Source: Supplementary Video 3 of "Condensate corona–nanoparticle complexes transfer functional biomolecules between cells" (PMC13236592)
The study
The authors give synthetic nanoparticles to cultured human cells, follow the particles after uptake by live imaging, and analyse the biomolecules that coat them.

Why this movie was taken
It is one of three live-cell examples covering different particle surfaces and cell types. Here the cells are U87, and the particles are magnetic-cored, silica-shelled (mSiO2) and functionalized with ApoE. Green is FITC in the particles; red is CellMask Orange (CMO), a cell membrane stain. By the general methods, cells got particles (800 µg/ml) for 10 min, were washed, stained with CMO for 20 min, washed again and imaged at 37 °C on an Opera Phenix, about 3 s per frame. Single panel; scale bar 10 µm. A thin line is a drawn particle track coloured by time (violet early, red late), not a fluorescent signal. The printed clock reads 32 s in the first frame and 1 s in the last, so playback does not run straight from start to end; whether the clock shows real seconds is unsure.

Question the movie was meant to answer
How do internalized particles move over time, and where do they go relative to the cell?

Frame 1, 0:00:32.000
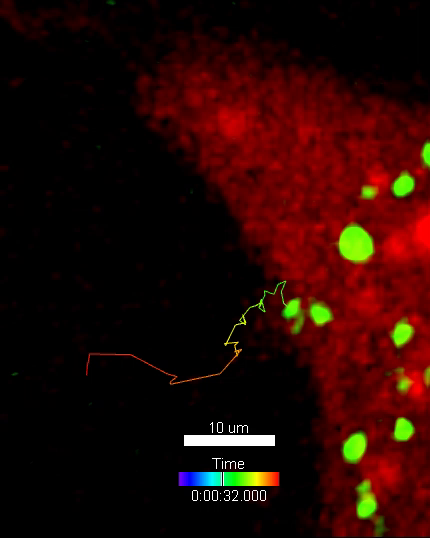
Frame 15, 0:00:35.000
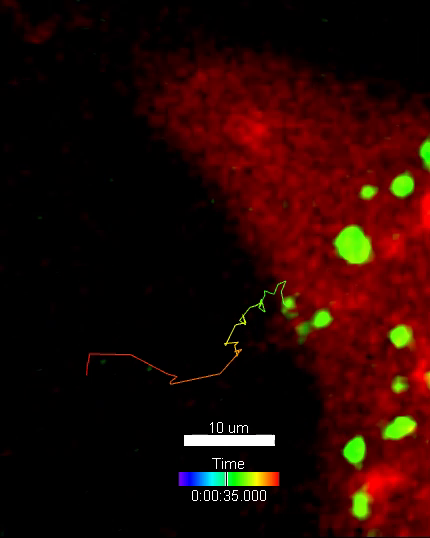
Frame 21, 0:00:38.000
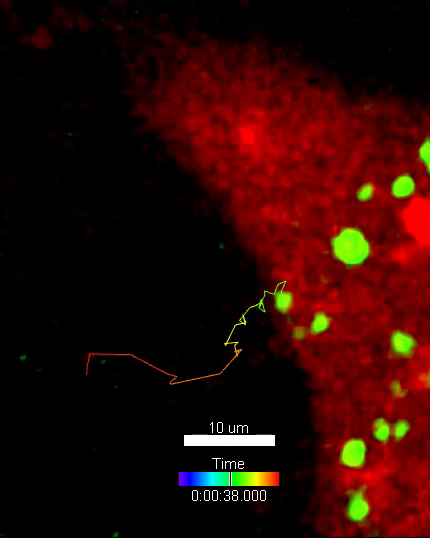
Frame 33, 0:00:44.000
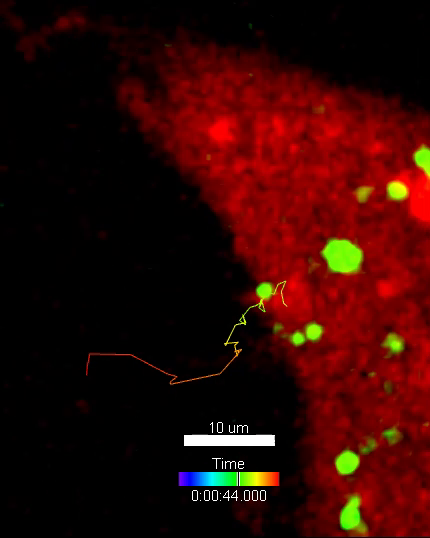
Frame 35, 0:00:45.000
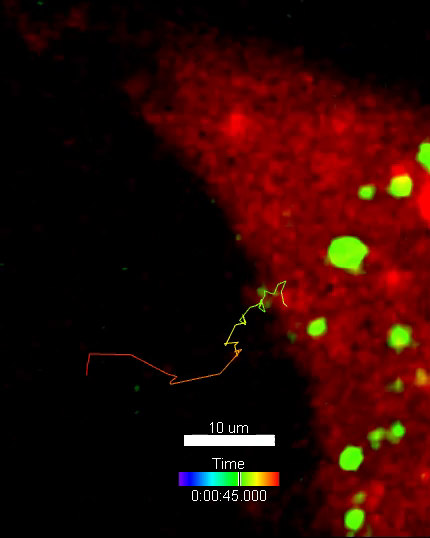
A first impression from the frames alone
A regional flow of the cell carries most clusters and may explain nearly half of the 'release' track before detachment. Frames: from clock 0 to 1:15, by my rough contact-sheet estimates, the clusters away from the tip move outward and away from the tip. The neighbour and the lower cluster each move about 6-7 µm, the largest cluster about 4 µm, and a cluster near the tip under about 1 µm. The interval 32 s to 1:15 looks similar in rate to 0-32 s. Between 32 s and 1:05 the tracked cluster moves about 4-4.5 µm along the margin and about 6 µm outward. Its neighbour moves almost as far along the margin (about 3.5-4 µm) but only about 1 µm outward. Inference: much of the early along-margin path is shared cell movement. Relative to its neighbour, the tracked cluster mainly moves outward. This revises the notes' motor-like 'run along the margin', and clusters could serve as strain markers of a spreading cell. A gradient of movement cannot come from a uniform stage shift.

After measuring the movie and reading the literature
Shared drift contributes to nanoparticle release track
While one nanoparticle cluster is tracked leaving a single cell, six of nine other clusters and the nearby cell edge also shift a few micrometres in a similar direction, matching roughly a quarter to two fifths of the net early track, but a true flow of the cell was not demonstrated and cannot be separated from stage drift, which is measurable in two companion movies.

The test that would decide this, tracking against fixed points on the substrate, cannot be run in this movie, and a split-half test of a steady local flow did not support it: each cluster's deviation from the mean in the first half does not reliably predict the second (r = 0.26, p = 0.15). What follows concerns one U87 cell and nine clusters.

The movement itself is real. Over 44 distinct images the six clusters away from the tip are displaced 2.5-3.9 µm and the three nearest it 0.3-1.3 µm. Beyond noise, 8 of 9 move down and 6 of 9 left, and they differ from one another by about ten times the noise. With the two early images the totals match the first reader's, if identities hold across an unseen gap. The left margin advances 1.2-2.5 µm at 6 of 6 points, while the upper margin barely moves or retracts. A single uniform shift therefore cannot explain everything.

The interpretation is narrower than proposed. From clock 32 to 65 the tracked cluster moves 7.5 µm net. The six clusters away from the tip match 24-40% of that vector (the neighbour 31%), and the three at the tip 2-12%. Along the slanting margin the tracked cluster moves only 1.6 µm, against 7.3 µm outward, so most of its displacement is its own. The image-vertical part is largely shared, which is what the reader saw.

Several measurements go against a smooth cell flow. A uniform shift already removes 61% of the squared displacement; an affine field predicts a left-out cluster little better for the whole interval and slightly worse for clock 32-65. Close clusters can differ by 1.8-2.9 µm, and step correlation does not fall with distance. Stage drift is present in both companion movies: 32 spots outside cells in Video 2 shift about 1.9 µm left and down, and six in Video 1 about 0.6 µm. Against drift alone, the upper margin and tip clusters do not follow.

My best account is advance of the left side of the cell mixed with drift and individual vesicle motion. Displacement is seen; its cause, and any role in release, are untested. Methods give about 3 s per frame, so the clock may be a frame index and no real speeds are quoted.

I found no mention in the text, Fig. 1 or Supplementary Fig. 6. The principle is known: particles swept along by a moving Acanthamoeba were re-analysed relative to the cell (PMC5155589), and registration before tracking is established (PMC535927). What remains is a caution: correct this track for drift and cell movement before reading its early part as transport.

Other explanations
(1) Stage or sample drift plus independent vesicle motion, about 35%. FOR: outside spots drift in 2 of 2 companion movies; a common jump of clusters, (-0.55,+0.59) µm at clock 44, reverses at 45 (only 0.2 µm in red); drift of the mean size would also move the left margin about 1.6 µm outward (inference); smooth-field tests are weak. AGAINST: it should move the upper margin about 2 µm inward, but 0-0.8 is seen, and 3 of 3 tip clusters do not follow. 
(2) Independent directed transport that happens to agree, about 8%. FOR: close clusters differ. AGAINST: 8 of 9 move down and 6 of 9 left beyond noise, and the margin advances too. 
(3) Rigid rotation, under 2%: antisymmetric part -0.017 vs shear -0.09. 
(4) Replayed or spliced frames, excluded as cause: playback wraps and frames repeat, but 44 images run in clock order.

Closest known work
Nearest opened: PMC5155589: in Acanthamoeba, intracellular particles are swept along with the moving cell, and tracks recomputed relative to the cell centroid lose much of their directionality. Same principle. Left as new: only the application to one nanoparticle release track in one U87 cell, with a non-uniform rather than whole-cell shift, and that part is unproven. 
PMC535927 (opened): registration for global cell movement and local deformation before tracking nuclear particles; same remedy. 
PMC9798377 (opened): subtracts possible drift before classifying nanoparticle and vesicle tracks in A549. 
PMC8774281 (opened): lysosome-nanoparticle co-movement; no regional flow in passages read. 
PMC5688094 (not opened; abstract only): advection plus active diffusion in fly oocytes.

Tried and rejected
Membrane texture as tracer: next-frame correlation only 0.05-0.28. Patch matching of the margin: slides along the edge and hits search limits. Faint outside features as fiducials in Video 3: fixed pattern in red, weak and inconsistent in green; outside spots in Video 2 did give a coherent drift. Automated linking of the dim tracked cluster jumped to its neighbour, so endpoints were read from listed candidates and the drawn track. In-cell flow in Video 2: 0 green and 2 red objects passed; one is motionless and is probably overlay, so not testable. Steady local field: split-half correlation 0.26, p = 0.15.

